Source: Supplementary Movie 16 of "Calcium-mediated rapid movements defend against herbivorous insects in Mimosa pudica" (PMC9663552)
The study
The authors make transgenic Mimosa pudica (sensitive plant) expressing the cytosolic calcium sensor GCaMP6f (brighter when calcium rises), and record calcium and electrical activity together in touched or wounded leaves, with and without drugs that interfere with calcium.

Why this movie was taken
It is the treated half of a pair; Movie 14 is its control. The cut leaf took up 50 mM EGTA, a calcium chelator, through its petiole for 3-5 h, then recovered in 1 mM KCl for at least 1 h. A leaflet is wounded (white arrow) at 0 s, and recordings are made on the rachilla (the axis bearing the leaflets) on the tipward side of the wound. Left: GCaMP6f fluorescence in false colour (scale not given), leaf upside down, with two recording electrodes on the rachilla. Right: calcium signal (ΔF/F0, red) and surface potential (mV, blue) against time after wounding. Images every 0.2 s; printed clock 0.0 to 19.8 s. No scale bar.

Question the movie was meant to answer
After EGTA treatment, what do calcium, surface potential and the leaflets do following a wound?

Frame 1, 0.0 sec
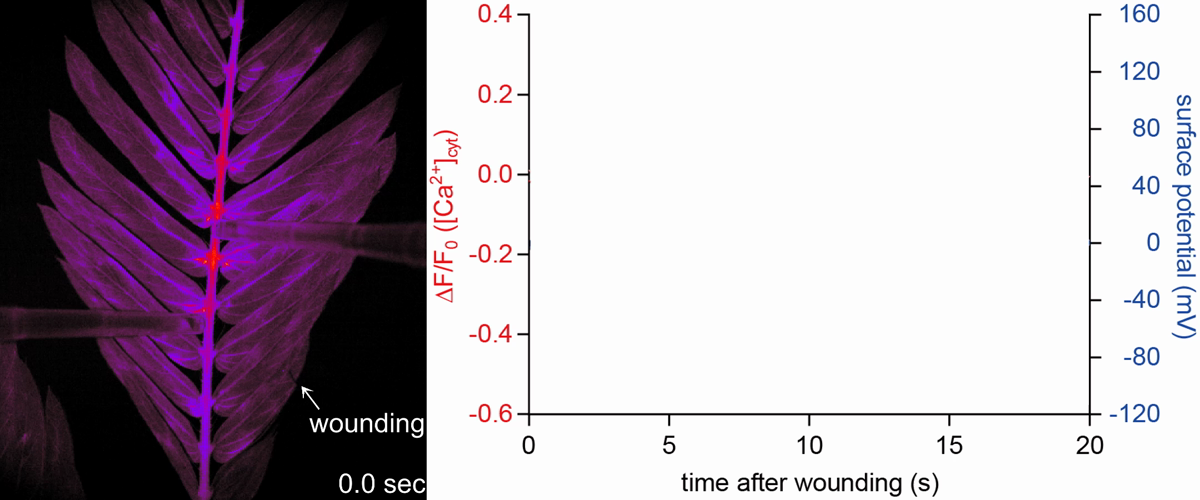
The system is a Mimosa pudica leaf axis, the rachilla, with its paired leaflets, each hinged on a small motor organ, the tertiary pulvinus. In untreated leaves, wounding is known to launch electrical signals and a cytosolic calcium rise that travel along the rachilla, largely through its vascular tissue. When the signal reaches a pulvinus, motor cells on one side lose potassium, chloride and water, and the resulting turgor loss folds the leaflet within seconds. Some of that calcium probably enters from the cell wall space through plasma-membrane channels. EGTA taken up through the petiole should chelate mainly this apoplastic pool, since it crosses membranes poorly, so the experiment asks whether signalling and folding can proceed without it.

At time zero the leaf is still at rest: the leaflets are spread on both sides of the rachilla, so their pulvini appear to have kept their turgor through cutting and treatment. GCaMP6f is brighter in the rachilla and at some leaflet bases near the electrodes than in the blades. Without a scale, this could reflect sensor expression or tissue thickness as much as resting calcium. The wound site is marked on a leaflet nearby, and neither trace has yet developed, so no response can be judged.

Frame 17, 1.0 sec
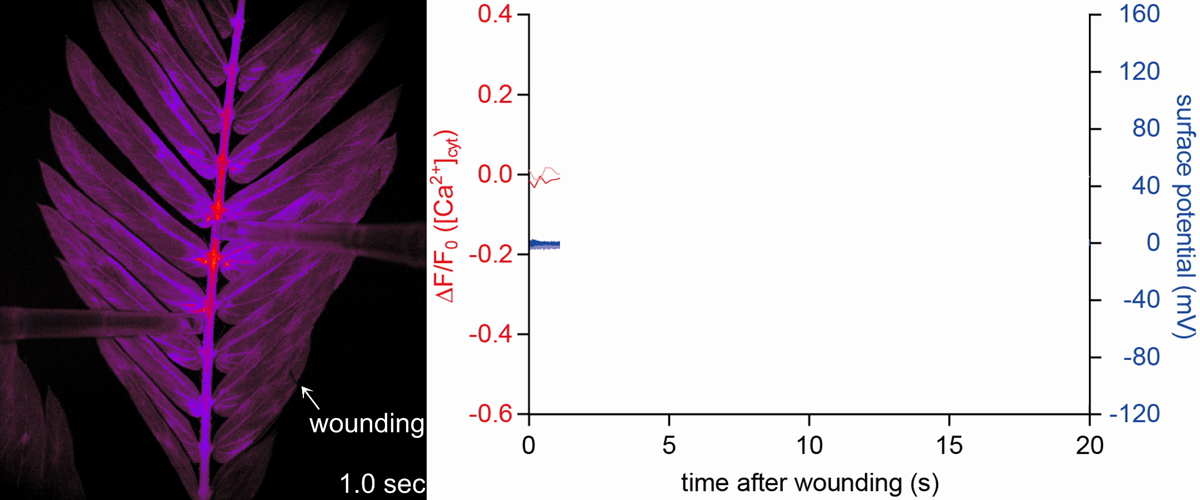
In the first second after wounding, the rachilla at the recording sites stays at rest. Cytosolic calcium only wavers within about 0.03 of baseline in both traces, no more than sample-to-sample noise, and both surface-potential traces stay flat near 0 mV, so the cells there have not yet depolarised measurably. The paired traces probably come from the two electrode positions. No leaflet has moved, so the pulvinar motor cells still hold their turgor, and GCaMP6f shows no visible rise spreading from the wounded leaflet.

This silence does not yet show that EGTA has blocked anything. A wound signal must first cross the injured leaflet, pass its pulvinus and run along the rachilla, so some delay is expected even in an untreated leaf. The flat baseline does show that the treated tissue is electrically quiet, without spontaneous firing, so a later response would stand out clearly.

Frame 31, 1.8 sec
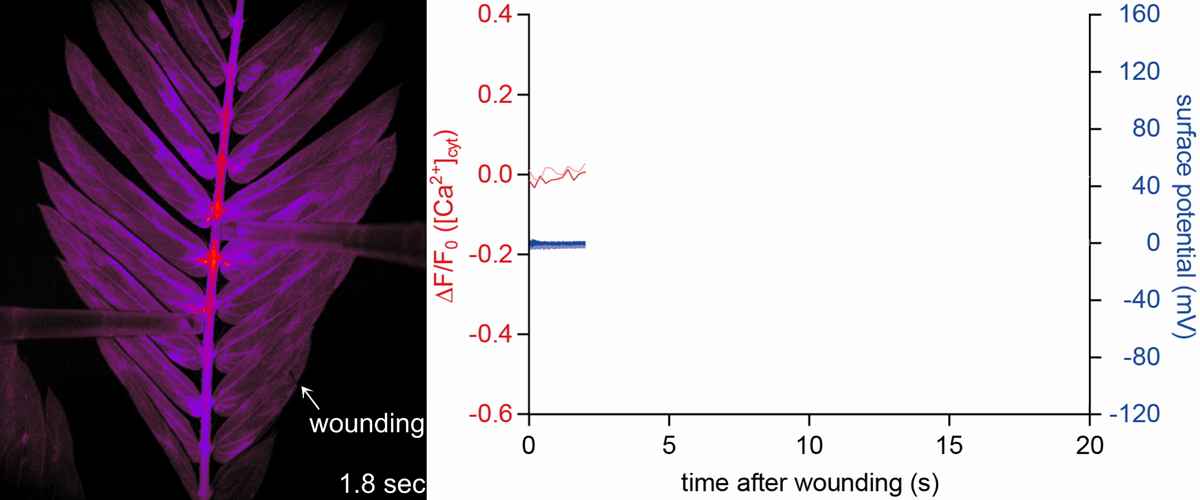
At nearly 2 s after injury, the treated rachilla is still not responding where it is recorded. Surface potential stays flat near 0 mV, so no depolarising wave has reached either recording site. Cytosolic calcium at one site, probably the one nearer the wound, touches about 0.025, while the other stays near 0.005; the small peak near 1.4 s fell straight back, so this looks like noise, and it is under a tenth of the roughly 0.3 rise that the wave brings in the control leaf. GCaMP6f shows no front leaving the wounded leaflet, and that leaflet and its neighbours remain spread, so their pulvinar motor cells have probably not begun to release ions and water.

This silence at the electrodes says nothing yet about EGTA, because the recorded rachilla of the control leaf (Movie 14) is just as quiet at this time. Excitation travels at about 2 cm/s in Mimosa petioles (PMC10198565), so most of the early delay probably lies in getting a signal out of the small injured blade rather than along the axis.

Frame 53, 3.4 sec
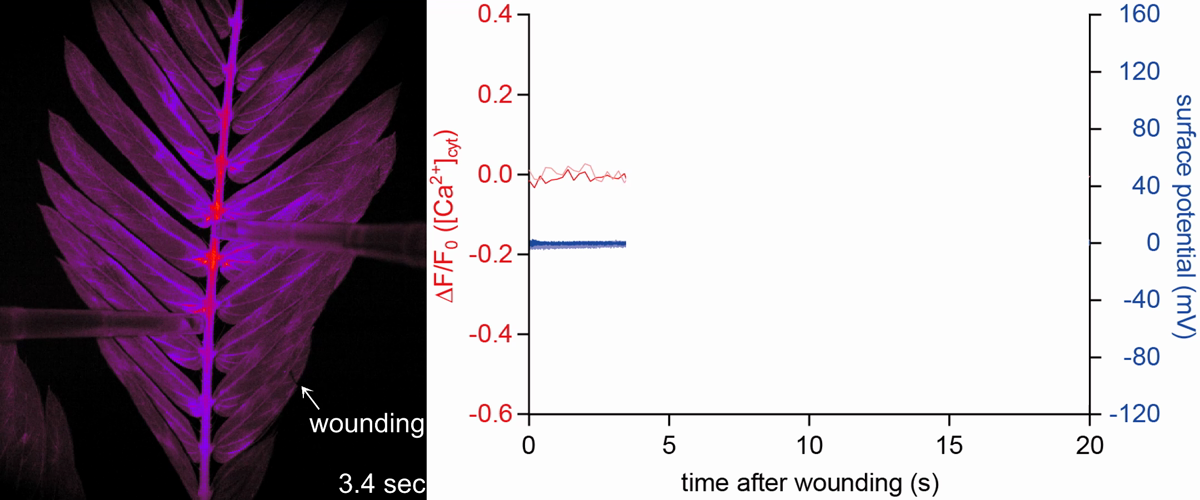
The treated rachilla is still at rest 3.4 s after wounding. Its cytosolic calcium has not begun to rise: the slight upward drift near 2 s has fallen back, and both traces now lie within about 0.02 of zero, which supports the earlier reading of noise. Surface potential remains flat at both electrodes, and no leaflet has folded, including the wounded one, so the pulvinar motor cells have kept their turgor.

The quiet rachilla is not yet a difference, since the recorded sites of the control leaves are also silent at this time. The injured blade is more telling. In control leaves GCaMP6f is already gaining brightness at the cut and, in one of them, along the wounded leaflet's midvein toward its base; here the cut edge and blade stay within about 2% of their starting brightness. Local calcium entry at the wound is therefore probably weak or absent. In plant action potentials generally, calcium entry is thought to open anion channels that drive depolarisation, so its loss could stop excitation before it starts. The visible part of this cut is only a short slit at the blade edge, so a milder wound remains possible.

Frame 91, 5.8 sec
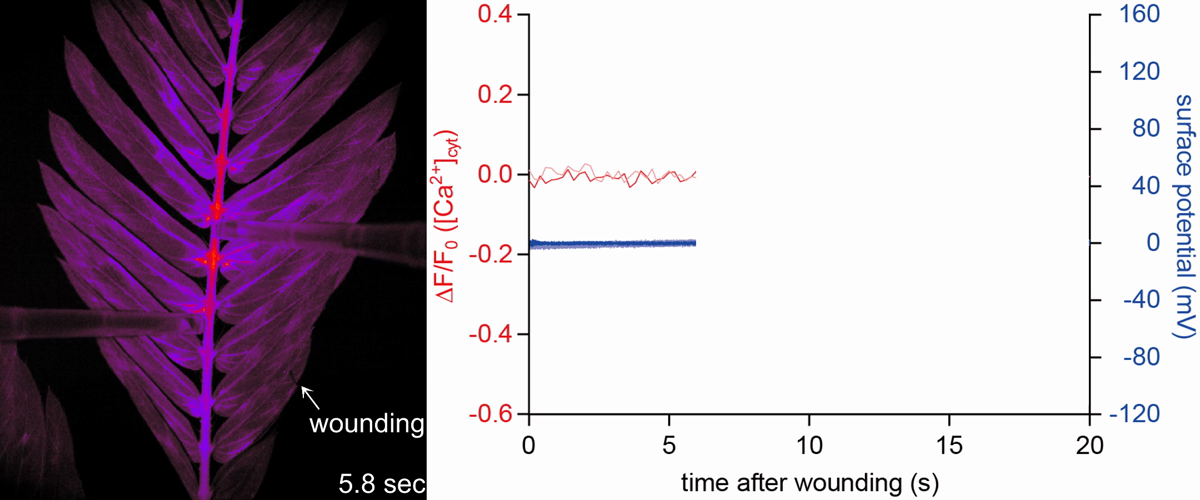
The treated leaf still does not respond by 5.8 s. In the rachilla, cytosolic calcium stays within about 0.03 of baseline; one trace dips near 3.6 s and recovers, and the two sites do not rise together or in sequence as a travelling wave would make them. Surface potential shows only a slow drift of about 2 mV at one site, far too gradual for an action potential, and every leaflet remains spread.

This is the time at which the two leaves begin to part. In the control leaf (Movie 14) a calcium wave has just entered the rachilla near the wound, at about 5.4 s, and the nearest leaflets are starting to fold, although its electrodes have not yet recorded a depolarisation. The treated rachilla shows no such front beside the wounded leaflet, and that leaflet's own pulvinus holds it open. The block therefore seems to act between the cut and the rachilla, but the difference is still less than a second old and a modest delay could explain it. Flat surface potential does not prove a normal resting membrane potential, so EGTA-weakened cells or an ineffective wound remain possible.

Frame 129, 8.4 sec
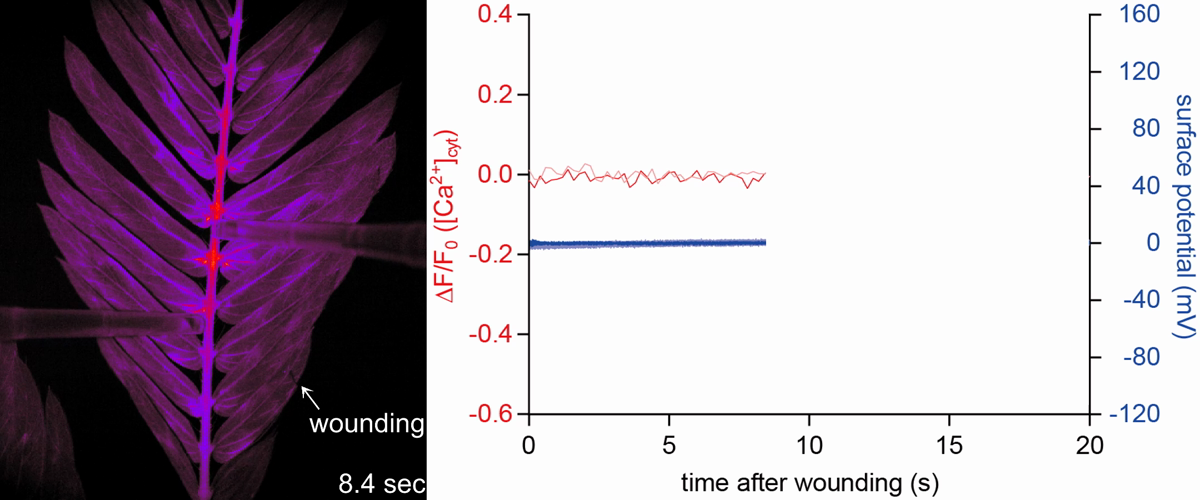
The treated leaf stays unresponsive through 8.4 s, and a simple travel delay is now unlikely. By this time the control leaf's wave has passed both recording sites, raising calcium by about 0.3 and shifting surface potential by about -60 and -85 mV, and leaflets are folding along its rachilla. In the treated rachilla, cytosolic calcium keeps fluctuating within about 0.03 of baseline; one trace dips near 7.8 s and recovers at once, just as it did near 3.6 s, so this is noise. Surface potential shows no depolarisation, and every leaflet, including the wounded one, keeps its posture.

In plants generally, wounding can also set off variation potentials, slower depolarisations thought to follow pressure changes or chemicals released into the xylem. None has appeared at the electrodes, though one could still come later. The leaflets remain spread without drooping, so the motor cells still hold turgor and simple wilting does not explain the lack of movement. Whether those cells could still fold the leaflets if excited is untested here. Lost apoplastic calcium is the likeliest cause, though an unequal wound or general EGTA damage is not excluded.

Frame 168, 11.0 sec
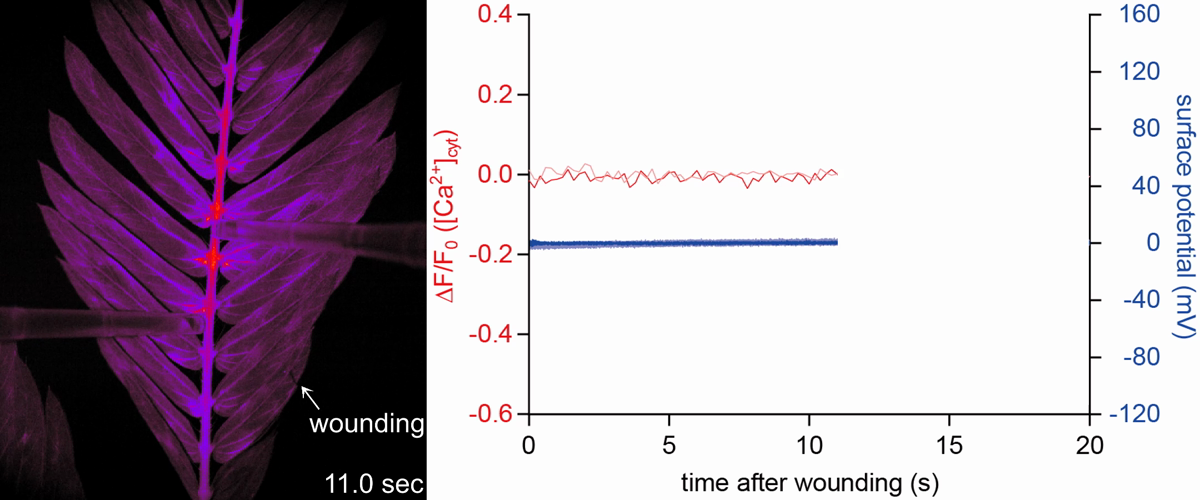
The treated leaf remains unresponsive at 11 s. In the rachilla, cytosolic calcium stays within about 0.03 of baseline, and the small upturns in the two traces after 10 s are no larger than earlier noise. Surface potential still shows only its slow drift of a few millivolts at most, and all leaflets, including the wounded one, stay spread, so their motor cells have not lost enough turgor to fold them.

The flat calcium traces also bear on internal stores. EGTA should leave calcium in the vacuole and endoplasmic reticulum largely untouched, yet no detectable release has occurred at the recorded sites. Probably any store release in this pathway needs calcium entry or depolarisation to trigger it, though long chelation might also have partly drained the stores. This leaf has shown no calcium rise at all, so it cannot itself prove that its GCaMP6f would report one.

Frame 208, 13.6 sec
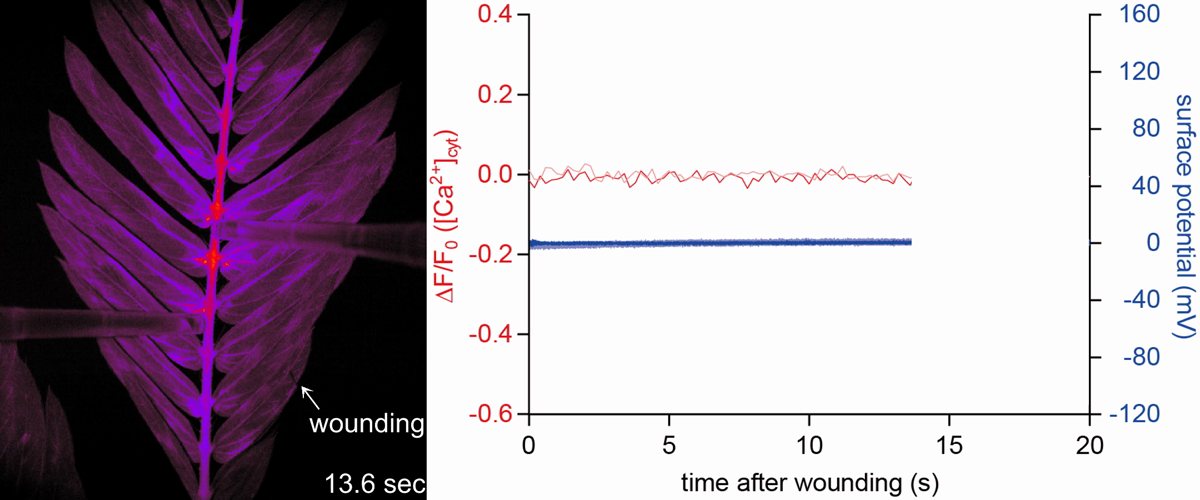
The treated leaf still does not respond by 13.6 s. The small calcium upturns after 10 s, which reached about 0.02 at one site near 11.2 s, have fallen back in both traces; one now ends about 0.03 below baseline and the other about 0.01 below, confirming that they were noise and not a late wave. Surface potential stays level at both electrodes, and the wounded leaflet and its neighbours remain spread, so their pulvinar motor cells still hold turgor.

The route of treatment may help explain so complete a silence. EGTA drawn in through the cut petiole should follow the xylem, reaching first the walls around the veins and rachilla bundles. Excitable cells in Mimosa petioles have been found in the protoxylem parenchyma and phloem (PMC7284940), so chelation there could probably stop both the start of excitation and its relay from cell to cell. With nothing detected even at the wounded leaflet's base, this leaf cannot separate those two steps.

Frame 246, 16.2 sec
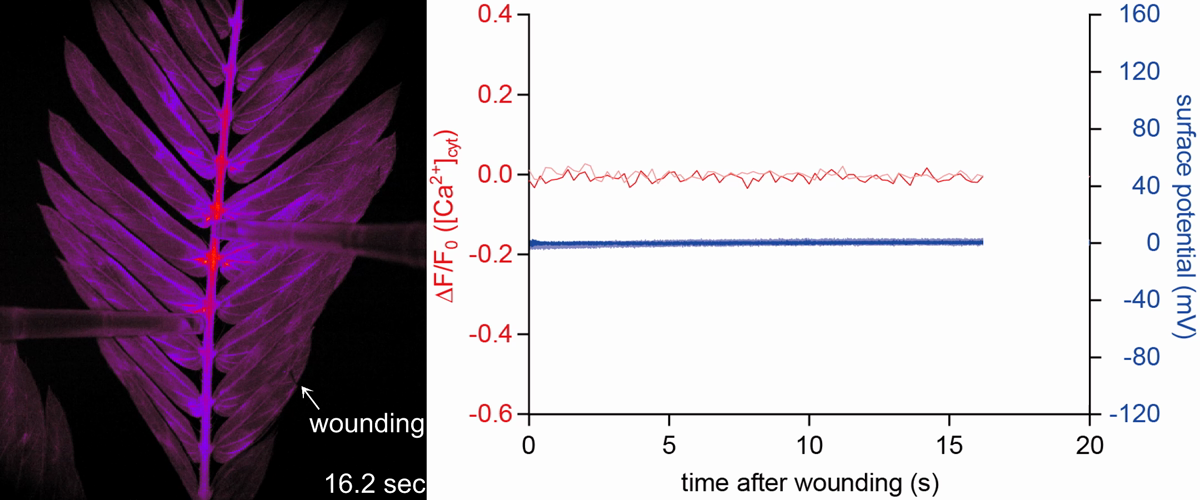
The treated leaf still shows no wound response at 16.2 s. In the rachilla, one calcium trace peaks at only about 0.015 near 14.2 s and the other reaches about 0.01 roughly a second later. If the traces are assigned as in the control leaves, the first bump belongs to the site farther from the wound, the wrong order for a wave leaving it. Each bump is also within earlier noise and subsides in well under a second, whereas the control leaf's calcium takes several seconds to decay. Surface potential does not move with either bump, and it lacks the second, slower negative shift that develops in the control leaf at about 12-16 s. The leaflets stay spread, so their motor cells still hold turgor.

The recovery bath held KCl, with no calcium listed, so the apoplastic pool was probably not refilled before wounding. Calcium loss may not be EGTA's only effect: the chelator releases protons as it binds calcium and can loosen calcium-linked wall pectins, either of which might also dampen excitability. Adding calcium back would help separate these possibilities; in earlier work it reversed the loss of folding that the chelator EDTA caused in tertiary pulvini (PMC7284940).

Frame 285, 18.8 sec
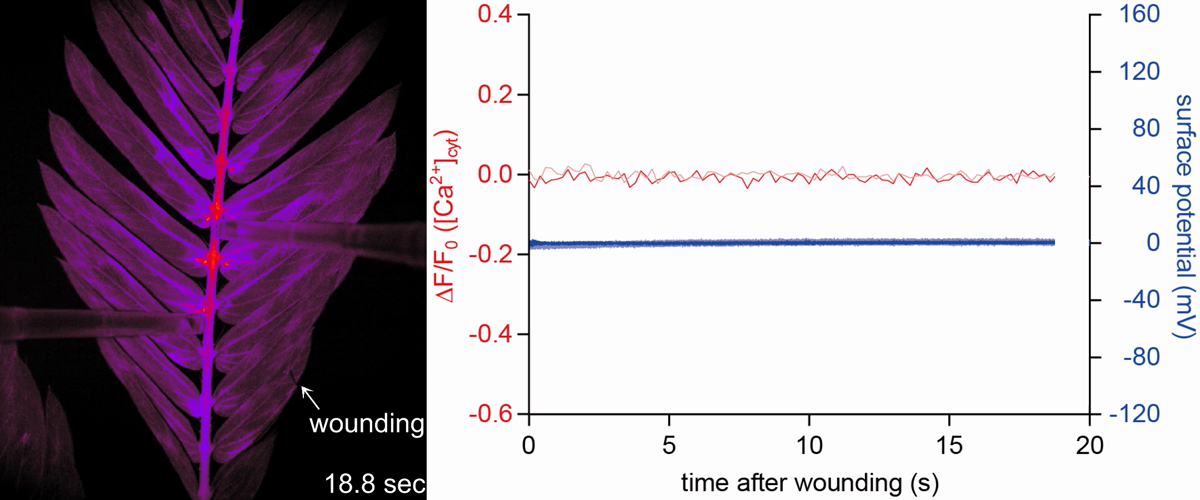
The treated leaf gives no wound response by 18.8 s, close to the end of the recording. In the rachilla, one calcium trace dips to about -0.02 near 17.4 s, then makes two single-sample peaks of about 0.01 and 0.007 near 17.6 and 18.0 s, returning to baseline between and after them. The other does not follow and surface potential stays level, so this is noise again. All leaflets remain spread, their pulvinar turgor apparently intact.

Calcium, voltage and movement have thus stayed silent together, as expected if apoplastic calcium is needed to start or relay excitation. EGTA binds calcium slowly, but hours of uptake probably left little free calcium in the walls to enter when channels opened, so it would not have to outrace a fast influx. The control leaf gave all three responses within about 8 s of its wound, so their absence here fits calcium loss, with the limit that this is one treated leaf and the two wounds may not have been equal.

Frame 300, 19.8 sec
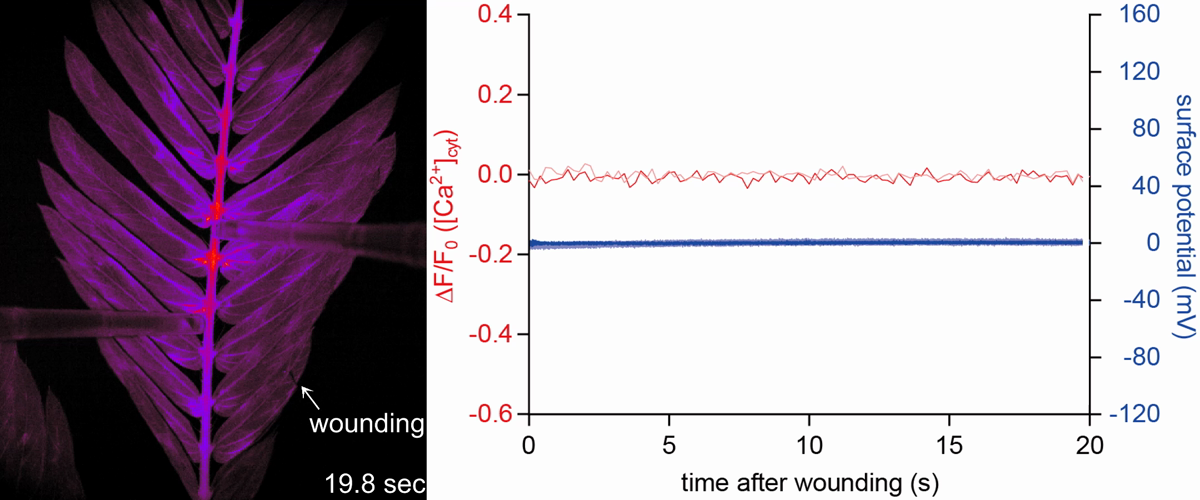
The treated leaf ends the recording as it began, without a detectable wound response. Cytosolic calcium in the rachilla dips to about -0.02 at both sites together near 19.4 s, recovers by the next sample, and dips briefly again at one site in the last sample. Falls this small, and one of them simultaneous at the two sites, are not a travelling calcium rise. Surface potential stays level, and the leaflets remain spread, so the pulvinar motor cells have not released enough ions and water to fold them.

For the nearly 20 s recorded, then, this EGTA-treated leaf shows no calcium wave, no depolarisation and no leaflet movement, whereas the control leaf shows all three within about 8 s of wounding. The simplest reading is that apoplastic calcium is needed early, to start excitation or carry it into the rachilla, and that folding fails because no signal reaches the motor cells. A calcium requirement within those cells is also possible, and slower responses after 20 s would be missed.

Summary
In Mimosa, wounding is known to launch electrical and cytosolic calcium signals that travel along the rachilla. At each tertiary pulvinus, motor cells then lose ions, water and turgor, and the leaflet folds within seconds. EGTA taken up through the petiole should chelate mainly cell-wall calcium, limiting its entry into cells.

In this treated leaf, none of these steps became detectable. From 0 to 19.8 s, GCaMP6f showed no wave in the rachilla and no change beyond about 2% at the cut. Calcium at the recorded sites stayed within about 0.03 of baseline, and its brief bumps, such as those near 2 and 14 s, subsided without a sustained or travelling rise. Both surface potentials stayed near 0 mV, with only a drift of about 2 mV at one site. The leaflets, including the wounded one, remained spread, so their motor cells kept enough turgor to hold posture.

The control leaf (Movie 14) is also silent at its electrodes for the first 5 s or so. Its calcium wave enters the rachilla at about 5.4 s and passes both sites by about 8 s, with calcium rises of about 0.3, surface potential shifts of about -60 and -85 mV, and folding leaflets. The treated leaf's silence therefore becomes informative only after about 6 s. With no response even at the wounded leaflet's base, the block probably acts early, at the start or first relay of excitation.

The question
After EGTA, this wounded leaf shows no detectable calcium rise, no depolarisation and no leaflet folding for nearly 20 s. The movie answers the descriptive question clearly for this leaf and period. At 0.0 s the leaflets are spread; at 8.4 s, when the control has fired at both sites, both signals here are flat; at 19.8 s the complete traces and unchanged leaflets confirm it.

It only partly answers why. The contrast with the control fits a need for apoplastic calcium, and a second EGTA leaf recorded on the baseward side of its wound (Movie 15) is also silent. Earlier work found that the chelator EDTA stopped folding of tertiary pulvini and that added calcium restored it (PMC7284940). One leaf still cannot exclude a milder wound (the visible cut is a short slit at the blade edge), general EGTA damage or a later response, nor show whether its motor cells could still fold.

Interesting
First, the block may lie in relay more than in the first calcium rise. In another EGTA-treated leaf (Movie 7), GCaMP6f brightens slowly along the wounded leaflet's vein over 10-30 s, but no wave follows in the rachilla. That also shows that the sensor can still report a rise after EGTA. I am fairly confident of the pattern, less so of its meaning, because here no vein brightening was found within 20 s. Cutting the midvein in every leaf and recording for a minute would help.

Second, surface potential at one site drifts upward by about 2 mV, mostly in the first 10 s, without calcium change. The main wound deflection in the controls is large and negative, and the second EGTA leaf shows a larger drift of the same slow form (about 8 mV), so settling of an electrode is the likeliest cause. Unwounded treated leaves and a longer baseline would tell.

Third, the pulvini hold the leaflets open after hours of EGTA, so maintaining turgor may need less apoplastic calcium than signalling does. I am moderately confident that posture is preserved, but not that the motor cells are healthy. Stimulating a pulvinus electrically, before and after restoring calcium, would test whether they can still fold and whether the block is reversible.

